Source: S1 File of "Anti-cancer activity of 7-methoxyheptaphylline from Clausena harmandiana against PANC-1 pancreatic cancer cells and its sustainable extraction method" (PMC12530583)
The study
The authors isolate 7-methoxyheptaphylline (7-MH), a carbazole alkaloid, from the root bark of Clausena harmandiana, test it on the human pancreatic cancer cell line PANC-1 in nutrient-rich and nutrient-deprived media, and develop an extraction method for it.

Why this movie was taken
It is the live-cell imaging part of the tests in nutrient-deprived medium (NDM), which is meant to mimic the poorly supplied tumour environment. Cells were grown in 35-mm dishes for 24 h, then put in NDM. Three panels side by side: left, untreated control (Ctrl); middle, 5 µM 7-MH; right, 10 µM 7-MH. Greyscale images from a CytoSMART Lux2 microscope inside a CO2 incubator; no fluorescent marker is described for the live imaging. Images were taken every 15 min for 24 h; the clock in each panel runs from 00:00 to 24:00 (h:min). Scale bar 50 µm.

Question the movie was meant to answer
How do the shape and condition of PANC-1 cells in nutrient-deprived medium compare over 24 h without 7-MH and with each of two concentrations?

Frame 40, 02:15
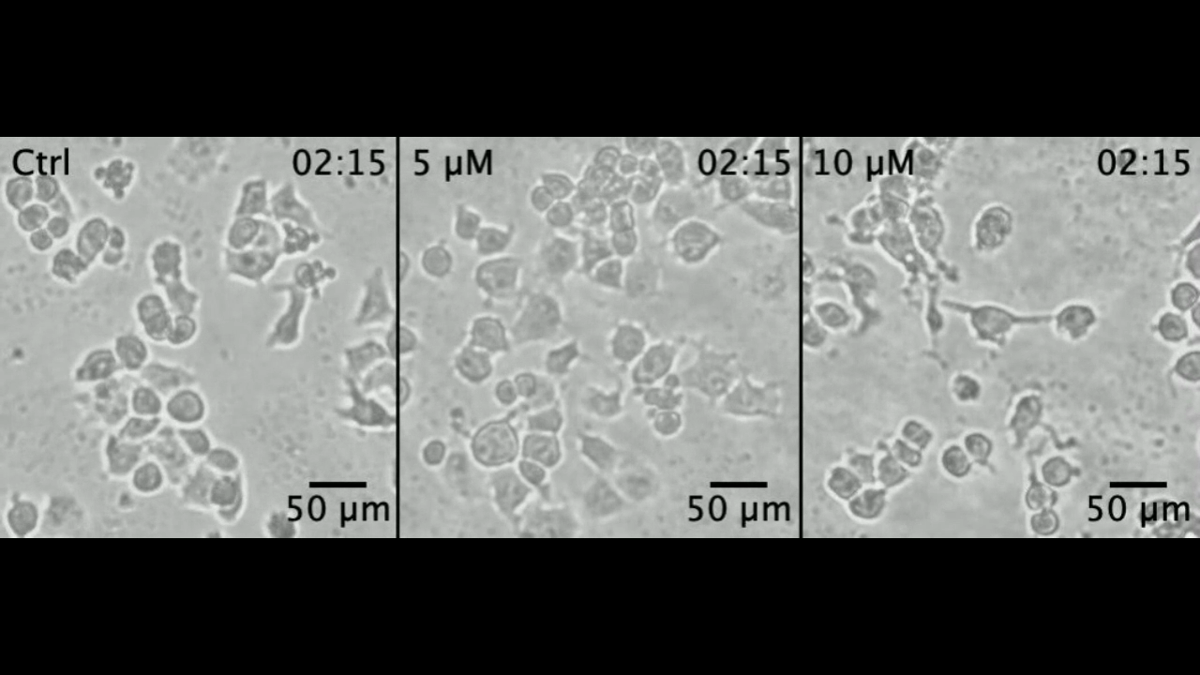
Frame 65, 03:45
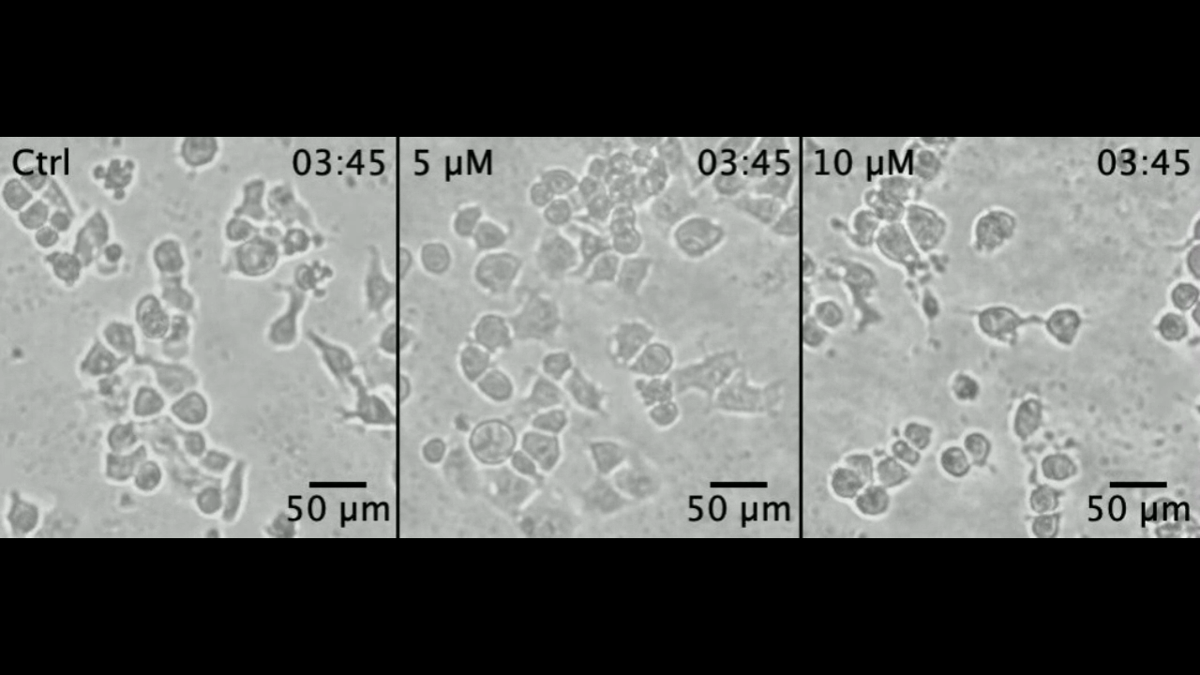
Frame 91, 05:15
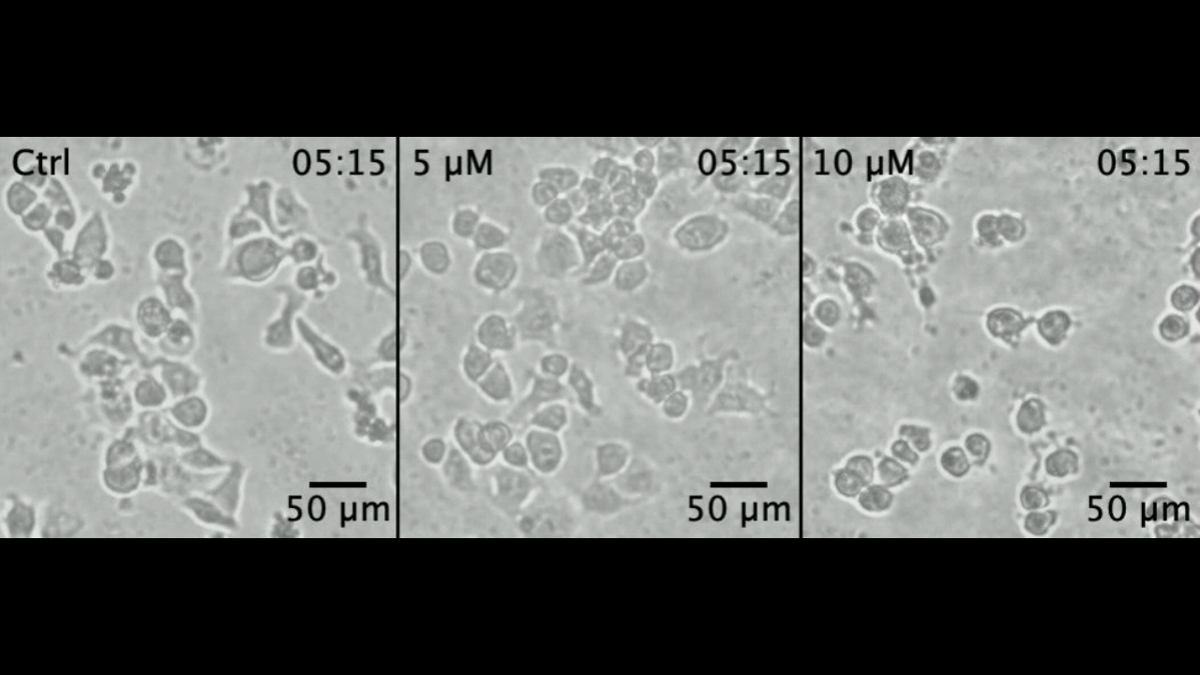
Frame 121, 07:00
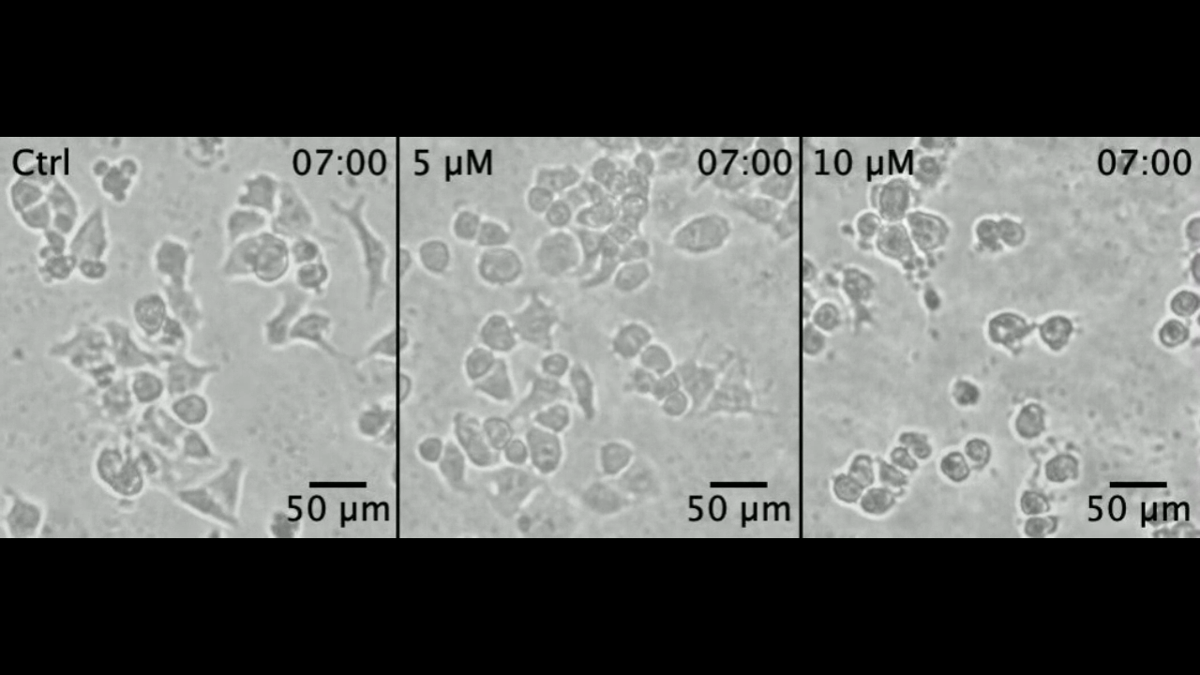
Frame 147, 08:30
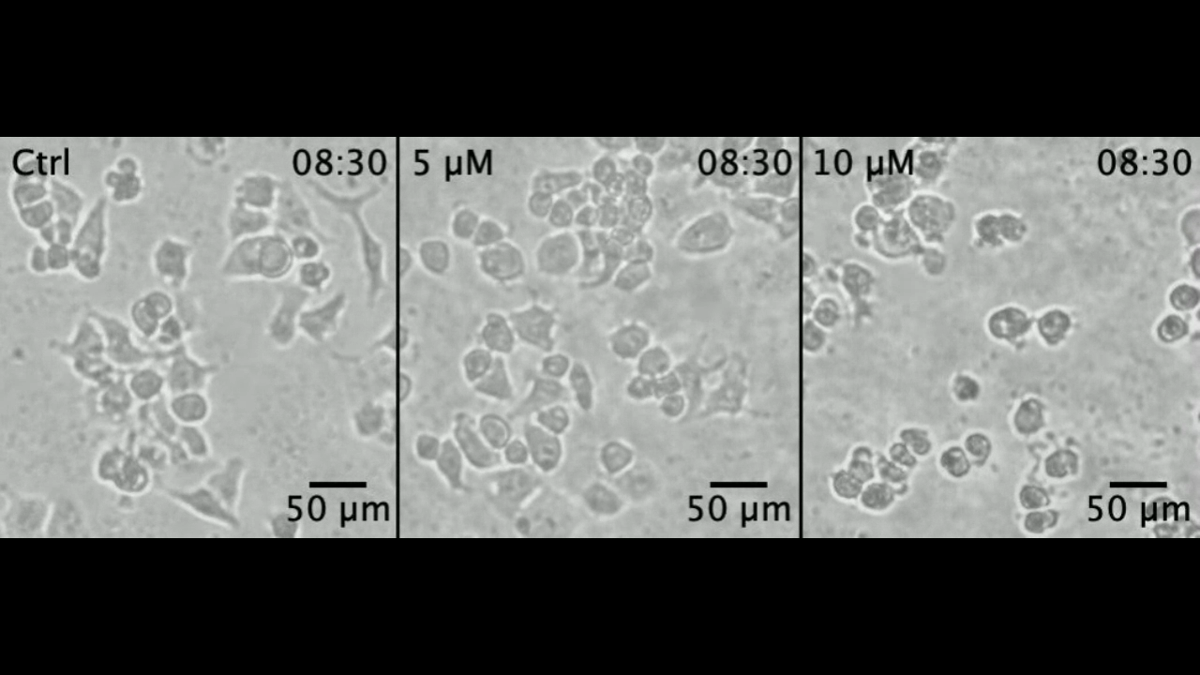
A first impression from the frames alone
Two starved control cells merge into one outline for about four hours, then come apart, and only one later condenses. Seen: around 02:00 two bodies lie pressed together. By 03:15-04:00 they form one granular oval with internal rims, which stays single to about 07:00. At 07:30 a round body sits inside or over one end, with a crescent beside it. By 08:15-08:30 there are two overlapping rims, and by 14:15 two separate smooth round cells. From about 17:45 one is small and dark, while the other stays ringed and smooth to 24:00. My notes did not follow this. Known: glucose withdrawal promotes entosis in breast carcinoma cells (PMC9402552), and engulfed cells can be released alive. Inference: this may be reversible cell-in-cell entry and escape under nutrient deprivation. One cell climbing over another, or a delayed division, would give similar outlines.

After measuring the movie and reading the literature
Two starved cancer cells overlap, then separate
In the untreated starved control, one pair of neighbouring pancreatic cancer cells closes up into a single oval outline for about two hours and then slowly comes apart; the unlabelled images cannot tell whether one cell lay on top of the other or was briefly inside it.

The test that would decide this, labelled membranes and nuclei in z-stacks, cannot be run on the movie. What follows concerns one pair of cells, in one of three panels.

The pair is real and its history is mostly as described, with a shorter merged phase. Among 97 distinct images, two rounded cells at the top of the central control island overlap by 01:30. Two rims can be read until about 04:45, first as a peanut, then as a granular body under a crescent-shaped cap. From 05:00 to 07:00 there is one oval outline. At 07:15 a smooth disc appears inside it with a crescent below; the step is local, without shift or loss of panel focus. The outlines then part, with a darker lens between them, and are separate by about 15:30. The left cell condenses from about 17:30-18:00; the right one stays smooth.

The cause is untested. The disc with a crescent, the undarkened merged stage and a single-outline area of 711-744 um2, close to a sphere holding both later cells, suit one cell inside the other. That area also fits partly stacked cells. While the cells part, both outlines seem to run through the lens, which is near the summed darkness of the two cells at six of eight times, but above it at 09:00-09:15. My idea that the 07:15 disc was the same lens failed: the dark patch peaks at 08:00. In the 5 uM panel, a newly divided cell overlaps its neighbour and later stands apart, so simple overlap and parting does occur here. I slightly favour overlap (about 50%) over reversible cell-in-cell entry (about 36%).

Division is unlikely: two cells existed before and after, and a real three-way division at 5 uM shows rounding, a Y-shaped bar and cleavage, none of which appears here.

The paper does not report the event. It says untreated cells kept normal morphology, and Fig 2 shows only 0, 12 and 24 h. The S2 movie cannot resolve such pairs, and a coarse look at the three panels found no second case.

The interesting reading would combine known parts: starvation induces entosis, some inner cells leave alive, and PANC-1 forms cell-in-cell figures after selenium compounds. Against it here, contact began at 1.5 h, while starvation entosis is described for long deprivation and escape is reported as rarer then. It is a lead only.

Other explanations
1) Reversible cell-in-cell entry and release, complete or partial: about 36%. For: cap around a round granular body 03:15-04:45, disc-in-crescent at 07:15-07:45, single-outline area 711-744 um2 close to that of a sphere of the summed volume of the later cells (about 700 um2, my arithmetic), merged stage not darkened. Against: 1 pair only; no nuclei or z; both rims look closed while parting; the area is not unique, since partly stacked cells can give anything from about 480 to 880 um2; contact starts at 1.5 h while starvation entosis is described for long-term deprivation and was scored at 72 h in MCF7; escape is reported as rarer in glucose starvation than with some other triggers; PANC-1 has very low E-cadherin.
2) One cell dividing near 07:15: about 5%. Two cells precede and follow; no plate or cleavage. Positive control: a 5 uM cell rounds at 03:00, shows a Y-shaped bar 03:15-03:45 and gives three bodies by 04:00-04:30.
3) Transient fusion or mutual flattening: about 7%.
4) Focus, drift or compression artefact: about 2%; focus and drift excluded for the 07:15 step.

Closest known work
Nearest: PMC6213452 (passages opened): PANC-1 cell-in-cell shown by two-colour dyes and time-lapse; same cell line, but induced by selenium compounds after detachment and ending in degradation of the inner cell. PMC5601622 (opened): glucose or total starvation induces entosis; same kind of trigger, not this cell line. PMC9102690 (passages opened): review; 12-18% of inner cells released in MCF7 and MCF10A, rarer in glucose starvation. PMC9402552 (passages opened): glucose deprivation promotes entosis in MCF7, counted at 72 h. PMC12524069 (passages opened): spontaneous entosis in adherent BxPC3 pancreatic cells; inner cells may escape. PMC7452867 (passages opened): entotic figures in fixed pancreatic tumours. PMC12252234 (passages opened): same set-up, untreated PANC-1 in NDM described only as intact. Left as new, if real: early reversible entry in untreated PANC-1 in NDM.

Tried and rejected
My first reading that the 07:15 disc is the first view of a steadily narrowing overlap lens: not borne out, since the dark patch peaks at 08:00 and shrinks unevenly. Division: rejected by comparison with the tripolar division at 5 uM. Focus or stage jump at 07:15: rejected. A ringed cell in the upper-right control island (06:30-23:45) as a second release: ring persists, no exit seen. First lens threshold (50) gave 0 at all times and is uninformative; repeated at lower thresholds. Four outline traces that locked on one body only were dropped. S2 movie too coarse.

